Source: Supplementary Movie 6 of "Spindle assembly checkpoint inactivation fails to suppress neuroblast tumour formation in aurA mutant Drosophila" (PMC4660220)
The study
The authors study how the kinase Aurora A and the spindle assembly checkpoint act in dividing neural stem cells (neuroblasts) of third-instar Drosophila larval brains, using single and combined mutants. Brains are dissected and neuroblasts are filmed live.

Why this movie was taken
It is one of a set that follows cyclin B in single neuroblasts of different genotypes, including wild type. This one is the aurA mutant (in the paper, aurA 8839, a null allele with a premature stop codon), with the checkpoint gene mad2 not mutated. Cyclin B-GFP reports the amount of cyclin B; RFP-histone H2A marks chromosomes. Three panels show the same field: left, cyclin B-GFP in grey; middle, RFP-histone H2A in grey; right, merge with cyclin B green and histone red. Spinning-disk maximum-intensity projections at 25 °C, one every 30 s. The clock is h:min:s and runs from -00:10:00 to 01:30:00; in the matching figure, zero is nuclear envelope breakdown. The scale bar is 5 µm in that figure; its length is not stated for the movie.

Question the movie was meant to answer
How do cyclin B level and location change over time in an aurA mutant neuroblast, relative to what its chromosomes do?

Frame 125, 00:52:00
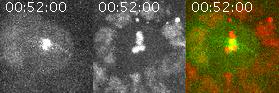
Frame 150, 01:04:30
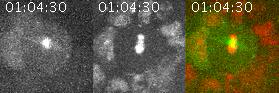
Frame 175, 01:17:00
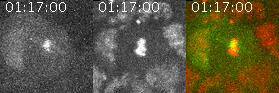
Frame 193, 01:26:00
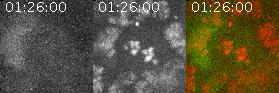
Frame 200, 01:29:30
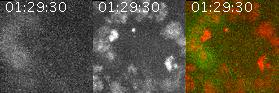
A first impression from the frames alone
Cyclin B drains slowly for about 25 minutes before anaphase, then the loss accelerates. Seen: the cytoplasmic disc fades from about 58:00, before any sister separation, and faster after 1:17:00, while the neighbour dims much less. Established: slow cyclin B loss under an active checkpoint is the signature of mitotic slippage, whereas checkpoint satisfaction normally gives a fast single fall. Inference: this cell may combine the two, with leaky or partial APC/C-Cdc20 activity followed by fuller release. The alternatives are one slow Aurora A-dependent destruction step, or a balance of synthesis and destruction that tips slowly. Paired anaphase argues against simple slippage but does not exclude it.

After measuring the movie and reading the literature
Cyclin B fades slowly, then fast, before anaphase
In one Aurora A-null fly neural stem cell, cyclin B falls gently for roughly 15-20 minutes and then quickly over the last 8-10 minutes before the chromosomes separate, a shape the source paper already plots for 12 such cells.

A wild-type fly neuroblast keeps its cyclin B until its chromosomes are lined up and then destroys it within minutes. The first reader noticed that this aurA-null cell fades slowly for about 25 minutes before anaphase and then faster.

The pixels support this in one cell. Its chromosomes first separate at 01:25:30. The whole-cell signal, corrected for background and bleaching, is flat until about 60:30, then loses about 1 % per minute, and from about 77:30 about 5 % per minute; two breaks fit better than one. Cytoplasm alone gives the same shape, with a slow loss of 13 % (strict bleach correction) to 23 % (none). The right-hand cytoplasm begins only near 70 minutes, so the slow phase is real but modest, and its start is uncertain. Histone sharpness, background and cell size are steady.

The other cyclin B movies are one cell each. Wild type falls from 2.5 minutes before anaphase. The hypomorph and aurA mad2 cells fall over about 7-9 minutes. None of the three clearly shows the long slow phase. In the cleanest cytoplasm of the aurA mad2 cell, cyclin B rises until about 26 minutes and then drops. That result goes against a slow phase that does not need the checkpoint. Sagging traces without Mad2 in Figure 4c (n=17) point the other way.

The cause therefore stays open. A slowed final fall without Mad2 shows, in one cell, that loss of Aurora A can slow destruction by itself. In this null cell the plate is tightest during the slow loss. I favour destruction that starts weakly and accelerates, at about 45 %. A checkpoint leak followed by release, at about 30 %, fits the longer half-time with Mad2 (46 against 23 minutes) and the aurA mad2 cytoplasm. Mad2 was never imaged in null cells, and nothing separates synthesis from destruction.

The paper already plots the finding. Figure 4d shows background- and bleach-corrected traces from 12 aurA-null neuroblasts, nearly all with a gentle decline and then a steep fall, and its stills appear to be this cell. The text gives half-times and names checkpoint-dependent and -independent delays, but not two phases. The nearest outside paper describes cenp-meta neuroblasts, where cyclin B declines gradually until anaphase while Mad2 and BubR1 persist. What remains new is only the explicit two-slope description. Following Mad2 and cyclin B together in null cells would decide the cause.

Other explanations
1. Leaky or weakening checkpoint first, then release (the reader's idea): about 30 %. For: no slow phase in the clean cytoplasm of the one aurA mad2 movie; longer half-time with Mad2; cenp-meta neuroblasts lose cyclin B slowly while Mad2 and BubR1 persist. Against: sagging traces in Fig. 4c without Mad2; tight plate during the slow phase. Pure slippage without release is unlikely (<5 %) because the trace accelerates and the chromosomes part in two groups.

2. Synthesis/destruction balance tipping slowly: about 15 %. Nothing here separates the two.

3. Bleaching, focus or size change making most of the slow phase: about 10 %. For: small loss, half removed by strict correction, later onset on the right side. Against: flat brightest neighbour pixels, steady histone sharpness, steady cell size, and the same shape in the paper's 12 bleach-corrected traces. It cannot explain the late fast fall.

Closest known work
PMC4660220 (source, opened): same movie and measure, 12 cells; it plots the shape but does not name two phases.

PMC4058087 (opened; nearest outside paper): Drosophila cenp-meta neuroblasts. Cyclin B declines "gradually but constantly" until anaphase while Mad2 and BubR1 persist; wild type starts 2.9±0.6 min before anaphase. Same cell type, reporter and slow loss. Differs: another gene, aneuploid exit, no later acceleration described.

PMC7098889 (opened at passages): gradual cyclin B1 loss in arrested HeLa cells as Mad2 signalling weakens; exit without division.

PMC6706241 (opened at passages): abrupt cytoplasmic cyclin B1 fall at metaphase-anaphase in Drosophila S2 cells, a normal contrast.

PMC3772928 (abstract opening only): slow degradation and synthesis balance in blocked human cells.

Left as new: only the explicit description of two slopes and their timing to anaphase in one cell.

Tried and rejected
First cytoplasm masks for wild type and hypomorph were poor: the wild-type box barely changed and the hypomorph box followed early redistribution; whole-cell discs replaced them. The aurA mad2 disc is affected by the nearby cell and the moving spindle; rechecking with separate boxes showed the lower cytoplasm has no slow phase, which removed my earlier support for a slow phase without Mad2 in that movie. Dilution by cell growth was tested and not supported. No neighbour correction for wild type. One script failed on syntax and was rerun. PMC3836401 was not available.

